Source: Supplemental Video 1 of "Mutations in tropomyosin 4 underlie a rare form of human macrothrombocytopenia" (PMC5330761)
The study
The authors examine TPM4, an actin-binding cytoskeletal protein, in people carrying a TPM4 variant, in Tpm4 mutant mice (the Plt53 allele and a knockout) and in cultured megakaryocytes, the large polyploid cells that produce platelets.

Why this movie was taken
It is one of a pair of time-lapse movies used to compare the shape changes of normal and Tpm4 mutant mouse megakaryocytes in culture. The file caption gives no genotype; from the order of the pair this is probably the normal (Tpm4 +/+) control, but that is not certain. The cells are probably derived from fetal liver, as in the paper's related culture experiments. Single panel, transmitted light in greyscale (it looks like phase contrast), with no fluorescent marker. 66 frames, 540 by 540 pixels. A 'Photo date' label at lower right is cut off, so no time can be read. Frame interval, total duration and scale are not given.

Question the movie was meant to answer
How does the shape of a cultured megakaryocyte change over time, if at all?

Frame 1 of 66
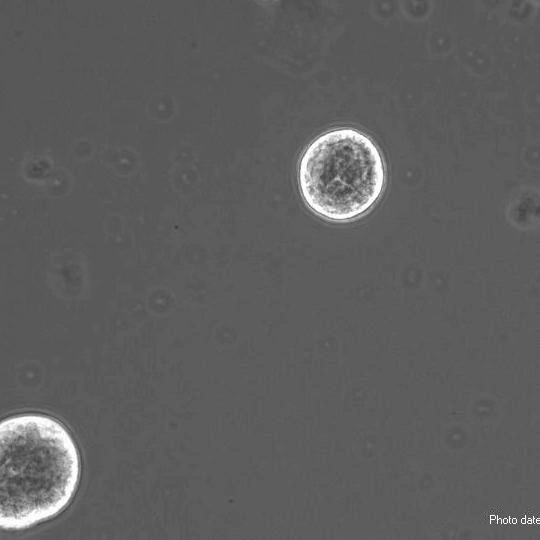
Megakaryocytes are the giant cells that make platelets. They copy their DNA repeatedly without dividing, and they stockpile granules and a large internal membrane reserve, the demarcation membrane system. In other cultures, a mature cell spends that reserve by pushing out long, beaded proplatelets: sliding and bundled microtubules drive elongation, while actin and myosin help organise the membrane reserve, set cortical tension and bend and branch the shafts. Tropomyosins such as TPM4 coat actin filaments, stabilising them and tuning their access to myosin and severing proteins, so losing TPM4 could plausibly disturb this remodelling. The movie asks whether, and how, a megakaryocyte of probably normal genotype leaves its resting shape.

At the start, both megakaryocytes, one only partly in view, are still in the compact state before any extension. Each is nearly spherical with a smooth margin and no visible proplatelets, blebs or spread edge, as expected if cortical tension is even all around; the bright rim is largely a phase halo from a thick, rounded cell. The fully visible cell has a dense, granular interior, consistent with packed organelles and membranes around a lobed nucleus, and the pale forked line inside may mark a cleft between lobes. Roundness alone cannot tell a mature cell poised to extend from an immature or inactive one.

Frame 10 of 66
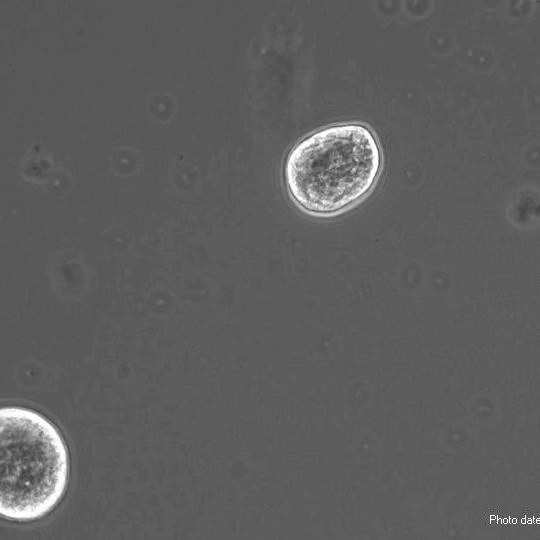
The fully visible megakaryocyte is losing its symmetry, the first sign that forces in its cortex or interior are no longer balanced. It turns from near-spherical to slightly oval by frame 5, tapers at one end by frame 7, and by frame 10 is a blunt-cornered ovoid with flatter sides. Its long axis swings one way and then back, so either the cell is rolling or the site of deformation is shifting; no stable pole is established yet. Probably actomyosin tension has become uneven, or microtubules are pushing from inside; phase contrast cannot separate these.

The interior reorganises or turns too: the forked line tilts and is lost, while streaks appear briefly around frame 7, so the line is weak evidence for a nuclear cleft. The rim halo thins, consistent with slight flattening. There is still no proplatelet. The partly visible neighbour only drifts and stays round, which argues against a culture-wide disturbance.

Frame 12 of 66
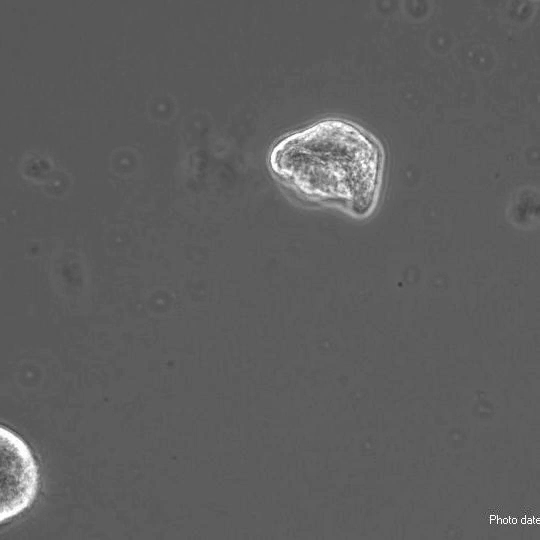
The megakaryocyte has now polarised, trading its near-even outline for two blunt lobes. After nine frames of mild distortion, one lobe and an angular corner appear between frames 10 and 11, and by frame 12 the corner has grown into a second lobe, with an indented margin between them. The neighbour also shifts more across the frame 10 to 11 step than in any earlier one, so that step may cover more time and the change may be less sudden than it looks. Because the first lobe stays on the same side in frames 11 and 12, this looks like directed remodelling and not just rolling.

Cortical actomyosin probably contracts in some places and yields in others, while microtubules may push into the yielding sites. Dark streaks run from the first lobe into the cell body, fitting membranes or organelles drawn along that axis, though surface folds would look similar. Along the indented side, a thin pale border lies outside the granular cytoplasm, possibly a thin sheet of spread cortex or partly halo.

These lobes are too short and thick to call proplatelets; they could be precursors or ordinary protrusions. The neighbour has largely left view, and its margin is briefly frayed, so it is now a weaker comparison.

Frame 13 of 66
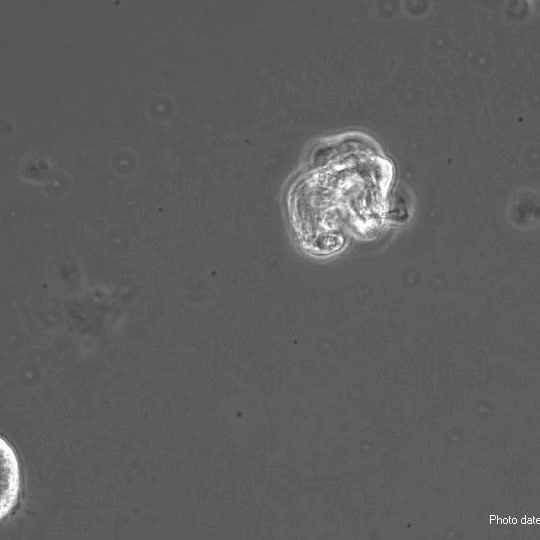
The megakaryocyte now breaks up its compact body into several thick, curved lobes, a much larger reorganisation than the earlier bending, completed within one frame interval. A deep cleft divides two broad lobes, one ending in a rounded, granular tip, while a darker, probably thinner lobe bulges from the opposite side. Beside the body, dark strands cross a pale veil that looks like thin spread cytoplasm.

Such cleaving and unfolding needs extra surface, which the demarcation membranes could supply, with actomyosin probably constricting the clefts. Fine striations curve along the largest lobe's margin, fitting aligned membranes or microtubule bundles, though surface folds could mimic them. In other cultures, thick pseudopodia like these precede slender proplatelets [PMC6678703]; none is visible yet, and vigorous blebbing remains possible.

The two lobes of frame 12 cannot be matched confidently to these, so my case for directed, lasting polarity was too strong. The neighbour's visible edge is still rounded but carries a small dark fringe and a fine thread at one place, so it may not be wholly inactive.

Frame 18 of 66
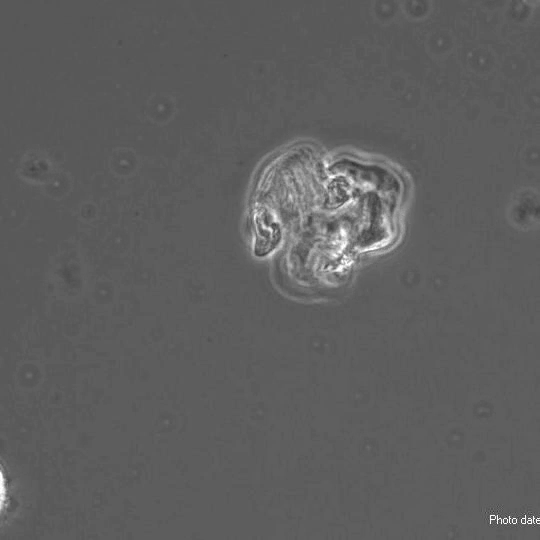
The megakaryocyte is flattening and unfolding, but not in one steady advance. The frame 13 cleft closes by frame 15 and the lobes fold back together, so that cleft was a temporary gap and not a lasting division. A short, knob-ended strand at the cell's edge also disappears. From frame 17 the cell reopens, and by frame 18 it has three broad lobes, about 2.5 times its starting footprint and a less glaring interior, as expected of thinner cytoplasm.

The largest lobe now carries long, nearly parallel striations leading toward a dense, granular tip. Microtubule bundles or aligned membranes are likely, though folds remain possible. Similar knobs stay traceable through most of the interval, and a second becomes distinct beside the new cleft, which favours durable, mobile lobes over simple blebbing. Probably the membrane reserve supplies surface while actomyosin tension alternately folds and releases it. There are still no slender proplatelets. The neighbour's remaining edge is fringed from frame 15 onward, so it may be starting to change too.

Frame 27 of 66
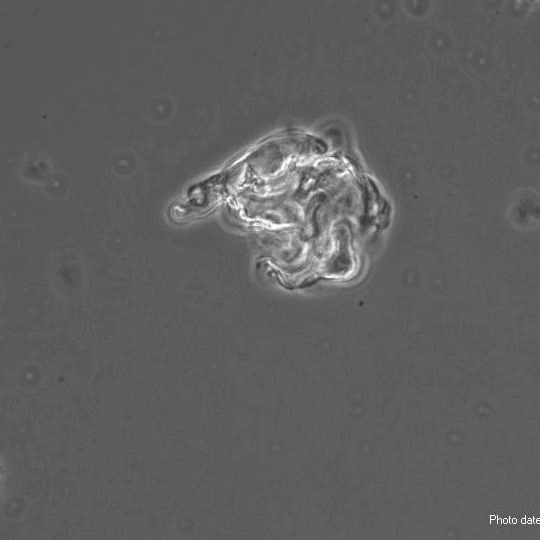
The megakaryocyte has turned one lobe into its first sustained arm while its body unravels into thick, winding folds. The dense tip of the striated lobe swings outward by frame 21, and by frame 23 it has probably become the knob on a broad projection. The projection then narrows between frames 24 and 25, and by frame 27 it is a tapered arm with a small rounded end. The arm gains little reach after frame 25, so reshaping outweighs elongation.

At frames 23 and 24, striations converge on the arm's base, fitting microtubules or membranes gathered into a shaft, with cortical actomyosin probably narrowing it. The arm's persistence argues further against simple blebbing. It resembles an early proplatelet, but is still short and lacks a clear row of beads.

By frame 27 the striated sheets give way to sinuous, cord-like contours, probably the membrane reserve folding into tubular processes, though overlapping ruffles could look alike. The neighbour has essentially left view.

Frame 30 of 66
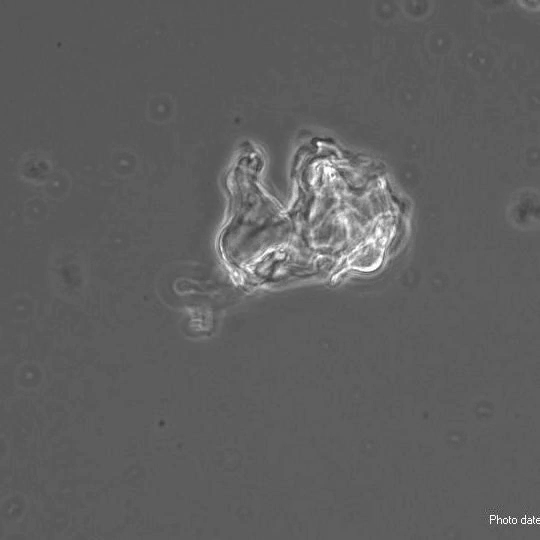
The megakaryocyte keeps its arm through frame 29 while bending and thinning it, then reopens its body in one interval. The arm swings sideways and becomes wavier with little added reach, so flexing outweighs elongation. A narrow, pointed process also emerges beside the bright-rimmed pocket and remains at frame 30.

By frame 30 a deep cleft separates a tapering, knob-tipped lobe from a bulkier, folded one, with cytoplasm still joining them at the base. Stored folds have probably opened out as actomyosin tension shifted, with microtubules supporting the tapered lobe; the cleft may close again, as the frame 13 cleft did.

Beyond the cell edge lie a faint, knob-ended loop and a separate pale patch, connected to the body by, at most, a thin thread. The loop may be the old arm at another focal height; blur prevents calling either a proplatelet or a shed fragment. The lasting arm I described is thus no longer clearly traceable.

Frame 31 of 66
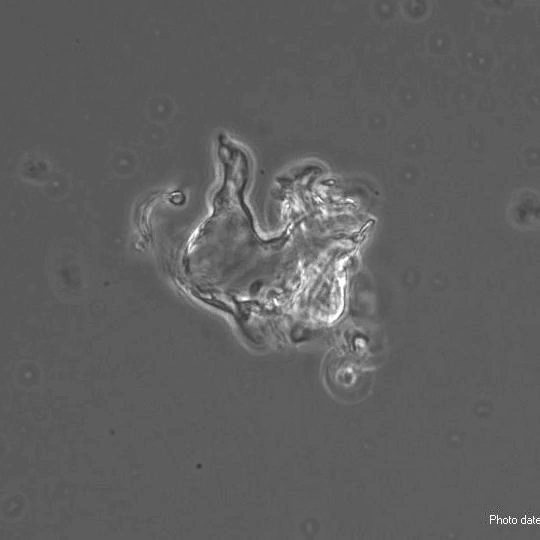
The megakaryocyte is now drawing its periphery into several narrow processes at once, the most proplatelet-like shape so far. Within one interval the tapered lobe narrows into a longer, knob-tipped shaft, and the cleft beside it widens into a smooth, rounded bay instead of closing. The cytoplasm at the shaft's base turns even and grey, as expected if it thins and flattens there, while the opposite lobe stays folded and bright. Microtubule bundles probably support the shaft, with actomyosin tension along the edge shaping the bay and the membrane reserve supplying surface.

A curved strand with a ring-like terminal swelling now arcs beside the cell, and rounded knobs appear off the opposite side. They could be early proplatelets with swollen tips, but blurred attachments leave shed pieces possible. The strand may be frame 30's loop, swung round, though the jump is too large to trace. A short, rod-like process also projects above the bright-rimmed pocket, possibly the earlier pointed one reoriented.

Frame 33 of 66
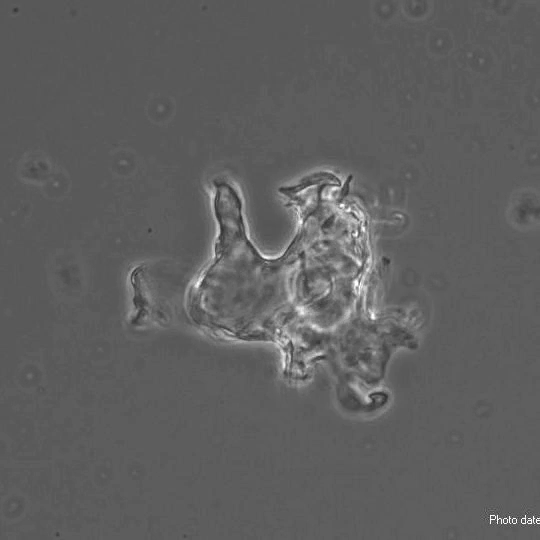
The megakaryocyte is moving its outgrowth from one side to another: the shaft shortens while a new region of cytoplasm spreads on the side where the loose knobs lay. The shaft loses reach over both intervals and ends blunter, without a clear knob, so its frame 31 elongation was not sustained. The bay beside it persists and broadens, as expected of a taut, actomyosin-supported edge.

The larger change comes after frame 32. A granular lobe with a curled tip and a pointed side process now joins the body, which favours attached processes over shed pieces for the frame 31 knobs, though individual knobs cannot be matched. Probably membrane reserve and cytoplasm flow into this lobe as microtubules support it. The folded half of the body flattens and reveals rounded inner contours, which could be nuclear lobes or membrane folds.

The curved strand folds into a hook, then becomes a short, kinked piece with no clear link to the cell. Detachment is possible, but a blurred tether could remain. None of these processes shows a clear row of beads.

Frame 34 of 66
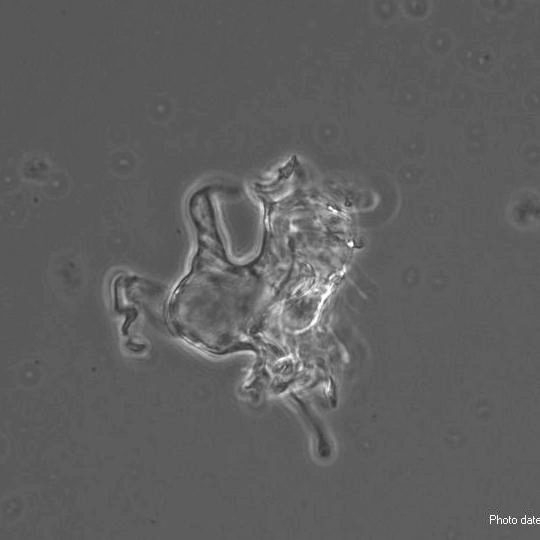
The megakaryocyte now extends a slender, straight process with a swollen tip from the side where the granular lobe had spread, its best proplatelet candidate so far. Within one interval the curl-tipped lobe gives way to folded cytoplasm with this shaft projecting from it. Microtubules probably stiffen the shaft, while the lobe's membrane and cytoplasm may have been drawn into it; uncurling of the existing tip could also contribute. It still lacks a row of beads.

The older shaft bends sharply near its end, and a blurred continuation arches over the bay toward the opposite lobe. Its apparent shortening at frame 33 may therefore have been partly bending out of focus. Likewise, a grey, blurred band now appears to join the kinked strand to the body, making detachment less likely. Such bending would fit actomyosin acting on a microtubule-supported shaft.

Fine straight fibres also project from the folded side, possibly retraction fibres left as that edge withdraws, or filopodia.

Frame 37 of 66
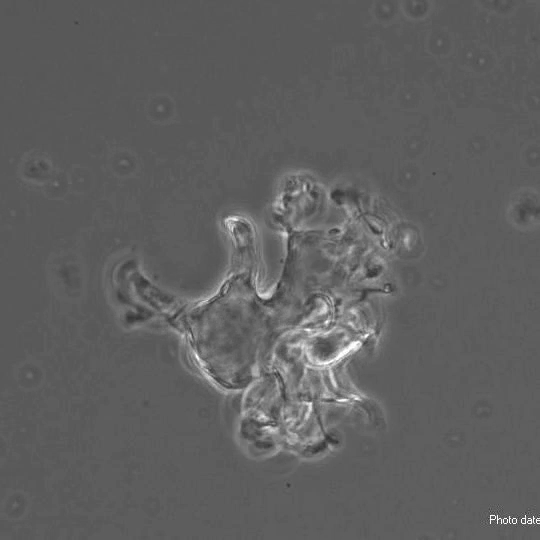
The megakaryocyte keeps remodelling its processes while unfolding more of its body, so the frame 34 proplatelet candidate does not simply elongate. That shaft swings sideways with its knob at frame 35. By frame 36 a thin strand, probably the same shaft, lies along the cell's edge and meets others at a dark node, and by frame 37 rounded, folded lobes occupy this side and the shaft can no longer be traced. Microtubules probably kept it stiff while actomyosin swung its base, before it folded back or was reabsorbed.

Most of the change comes after frame 36. The older shaft shortens to a hooked stub and its arch over the bay disappears, while a granular knob on a narrow neck forms across the bay. The folded half flattens, exposing dark swellings and a fine knob-ended rod, as expected if stored membrane is unfolding. A focus shift may exaggerate this jump.

The former kinked strand is now a thick arm joined to the body by a narrow stalk, so the detachment I considered at frame 33 is unlikely.

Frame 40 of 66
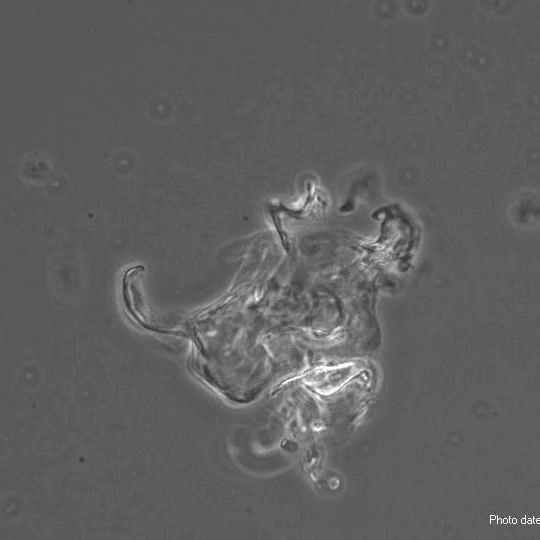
The megakaryocyte now thins its periphery into slender arms while its central body flattens, so processes and body are being remodelled together. After little change to frame 38, the hooked shaft gives way to a faint, striated veil that fills most of the bay by frame 40. The bay I read as a lasting taut edge has therefore relaxed, probably as the shaft's microtubule bundles splayed and actomyosin tension fell.

The knob across the bay unwinds into a kinked strand with a curled tip, and the stalked arm narrows into a smooth hook without gaining clear reach. This fits microtubules bundling as cytoplasm drains or redistributes, though a broad arm turned edge-on would look similar.

On the opposite side, the rounded lobes shrink to a stalked swelling at frame 39, then to a short string of small knobs, the first hint of proplatelet-like beading. A blurred loop beside it and a patch beyond the far edge could be tethered or shed.

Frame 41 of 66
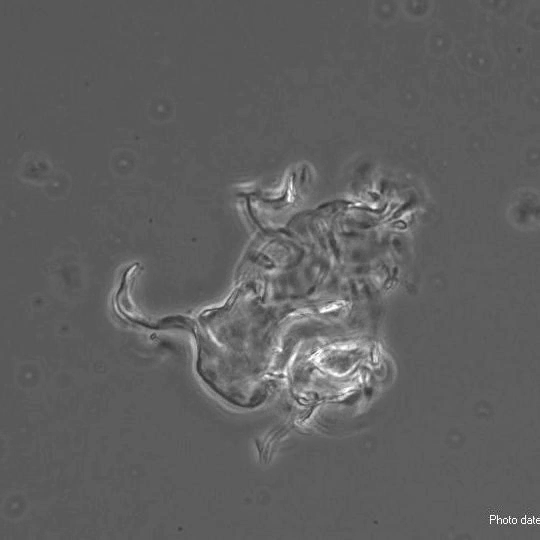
The megakaryocyte refolds one side of its body while keeping its best-established arm, so remodelling is local and not a whole-cell retraction. The hooked arm holds its position and reach, as expected of a microtubule-supported shaft, and the kinked strand also survives, swinging over as its base joins a sharper cell edge.

Between that strand and the far lobe, the faint striated veil gives way to thicker-looking cytoplasm with rounded contours and dark streaks. Cytoplasm and reserve membrane have probably moved in or folded over, though a change in focal height could exaggerate this. The far lobe's curled rim opens into several short processes, one with a looped tip.

On the opposite side, the bright-rimmed pocket now lies within a rounded, folded lobe set off by a pale groove, perhaps through local actomyosin tension. The small knobs are replaced by a blurred, forked process, so the beading I suggested at frame 40 was not sustained; retraction, bending or release could each explain its loss.

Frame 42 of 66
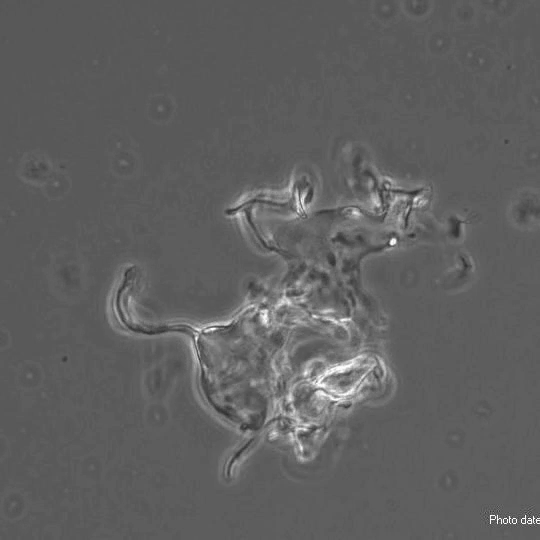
The megakaryocyte reopens the region it had just folded, drawing it into a narrow waist that flares into a thin, branched sheet. Within one interval the rounded contours and streaks give way to smooth grey cytoplasm with inward-curved edges, while dark granular material lies mainly in and around the waist. Actomyosin along these edges probably pulls the waist in, while membrane and cytoplasm redistribute into the sheet and its processes; the frame 41 refolding was therefore brief.

The kinked strand persists but now meets its tip segment in a T-shaped junction, and several short, angular processes rise from the sheet's far end. Beyond them lie two small dark pieces, perhaps joined by a very faint veil, so they could be tethered tips or shed fragments.

The hooked arm again holds its reach, supporting a stable shaft. On the opposite side, a smooth rod replaces the blurred fork, favouring bending or refocusing over release, and the pale groove around the pocket-bearing lobe becomes less distinct. No process shows regular beads.

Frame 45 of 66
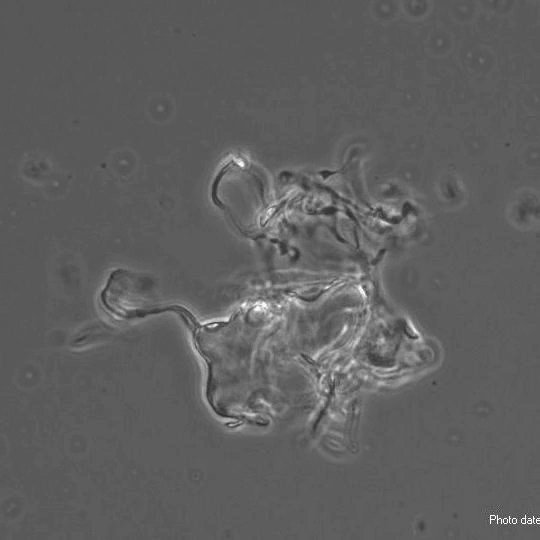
The megakaryocyte is thinning the bridge between its body and its branched outgrowth, while the pocket-bearing side unfolds. The dark granules in the waist are still there at frame 43 but largely gone by frame 44, leaving a pale veil crossed by a few dark strands and knobs. Cytoplasm and organelles have probably drained to either side, so the waist has thinned more than it has constricted. By frame 45 fine parallel lines run along the body's edge there, fitting membrane folds under tension or cytoskeletal bundles.

The bright-rimmed pocket opens into curved striations from frame 43, and its lobe becomes a flatter, pointed extension, so the pocket was probably a membrane fold that has now supplied surface.

The kinked strand bends into an open loop. The hooked arm keeps its shaft, but its tip widens into a thin paddle at frame 45, perhaps a flattened or splayed end. The blurred spindle beside it may be tethered or shed. The few knobs near the waist are too irregular to count as proplatelet beads.

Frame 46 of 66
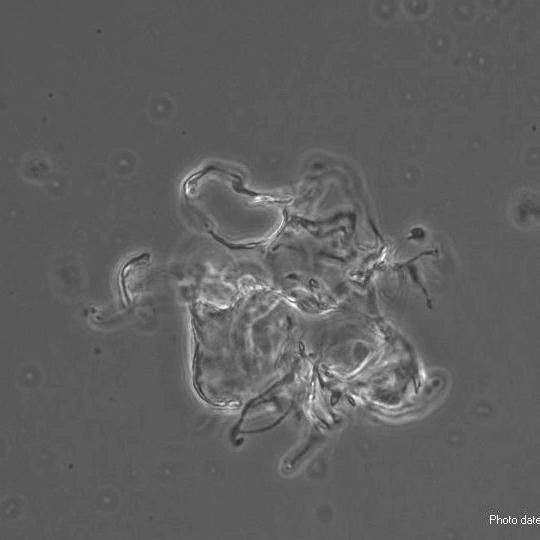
The megakaryocyte no longer shows its most durable arm intact, while the rest of its edge throws out new processes. After holding for many frames, the hooked arm's shaft can no longer be seen at frame 46. Its tip remains as a crescent beside the body, separated by only a faint grey blur, and rounded folds crowd the old base. The shaft may have severed, thinned to a tether or swung out of focus; release of the tip is possible but not shown.

The kinked strand's loop widens, its ends still meeting the branched outgrowth, as bending of a microtubule-supported strand would produce. The parallel lines at the waist give way to a scalloped, folded edge, suggesting tension there has eased. On the opposite side, folds converge on one point, near a knob-ended triangular loop and a blunt rod, perhaps where actomyosin gathers membrane. Thin branches and a dark knob with no visible stalk lie beyond the outgrowth. None shows regular beads.

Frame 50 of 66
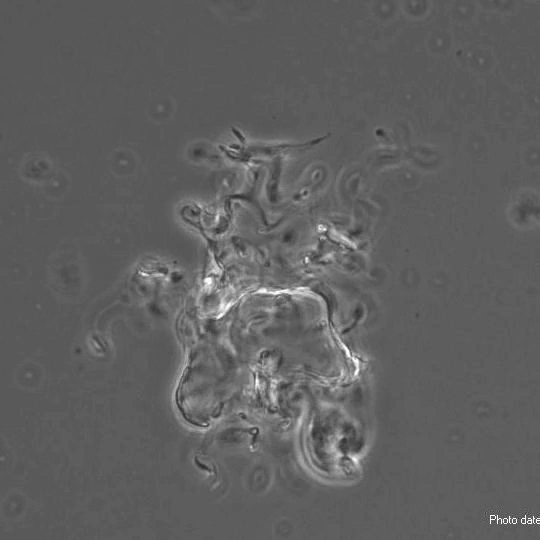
The megakaryocyte is separating into a thin, flattened body, a dense granular lobe and a widening tangle of slender processes. The body edge facing the outgrowth stays scalloped through frame 47, then straightens at frame 48; by frame 49 bright, continuous edges bound a smooth panel with a sharp corner, beyond which the granular lobe rounds up. Tension along that edge has probably returned after easing at frame 46. Organelles, perhaps including the nucleus, probably concentrate in the granular lobe while actomyosin tensions the panel's borders and membrane redistributes outward.

The kinked strand's loop holds to frame 47, then breaks down. By frame 50 the branched sheet has become bent, forked strands with small loops, as if sheet membrane were drawn onto microtubule-supported shafts, although blur hides many connections. This resembles a proplatelet network, but still lacks regular beads.

The hooked arm rejoins the body by an arched shaft at frame 47, so its apparent loss at frame 46 was not severing. It then kinks and folds into a blurred cluster. On the opposite side, the rod thins before both it and the triangular loop give way to short pieces, which may be tethered or shed.

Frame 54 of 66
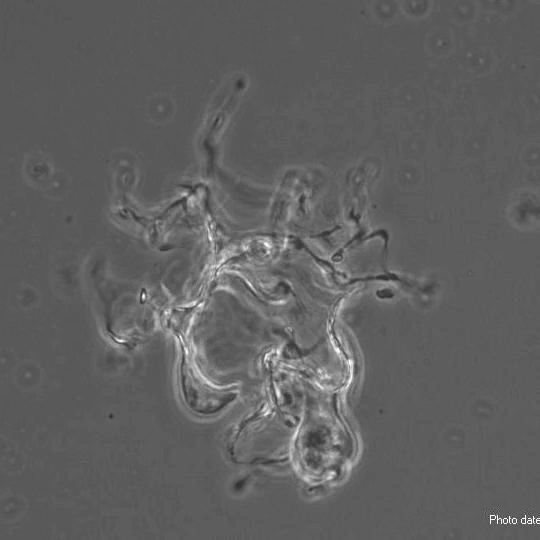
The megakaryocyte is turning its flat body into a thin frame of curved edges, with forked processes radiating from its corners. The body changes little to frame 51, although a forked strand comes into focus beyond the outgrowth. By frame 52 the sharp-cornered panel bows into a dome, and by frame 54 folds and smooth, thin-looking areas replace it, one bordered by a thickened crescent of granular cytoplasm. Cytoplasm and membrane have probably moved into these rims under actomyosin tension, though some smooth areas could be actual gaps.

The granular lobe now shares a continuous margin with the body through a broad neck, so "separating" at frame 50 was too strong. It keeps its dense contents while the periphery remodels, consistent with a nucleus-bearing remnant.

Where the hooked arm had folded into a blurred cluster, a smooth, curved strand is in focus by frame 52 and stays joined to the body by a pale veil, so at least part of that arm has probably survived. A forked shaft seen at frame 52 has probably straightened into the long, dark-tipped process of frame 54, with one swelling along it. Strands now visibly join at nodes, favouring a tethered, microtubule-supported network. It looks more proplatelet-like, but beading remains irregular, and an oval piece beside one strand may be tethered or shed.

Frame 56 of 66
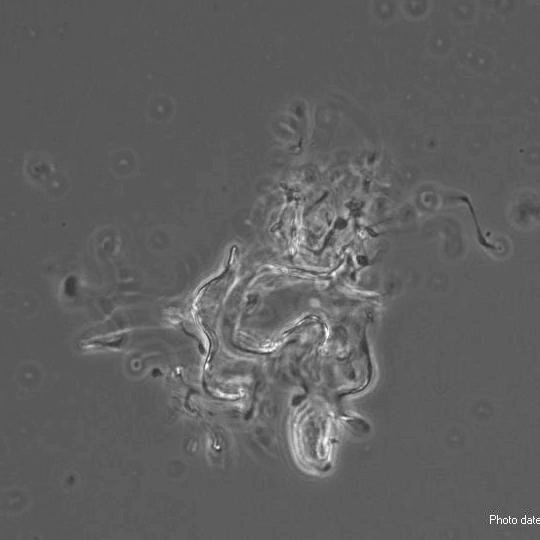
The megakaryocyte winds its body into rope-like folds while its outgrowth becomes a crowded tangle. At frame 55 the processes mainly bend or change focus, and the granular lobe keeps its dark contents. By frame 56 the flat, dome-edged body has given way to long, doubled cords curving around a smooth grey area. The missing time scale leaves open whether this was sudden. Actomyosin tension has probably gathered membrane and cytoplasm into these cords, with microtubules perhaps running along them, though edge-on folds would look similar.

The granular lobe becomes smaller, with a narrower-looking junction and bright, nested contours in place of its dark granules. Its contents may have moved out or been hidden by folding or defocus, so my nucleus-bearing reading is weaker.

The long dark-tipped process can no longer be traced. A slender, bent strand with a swollen end now reaches farther out beyond the tangle, the most proplatelet-like extension here; only a blurred, ring-bearing stretch suggests a tether, so release remains possible. Scattered knobs in the tangle still form no regular row of beads.

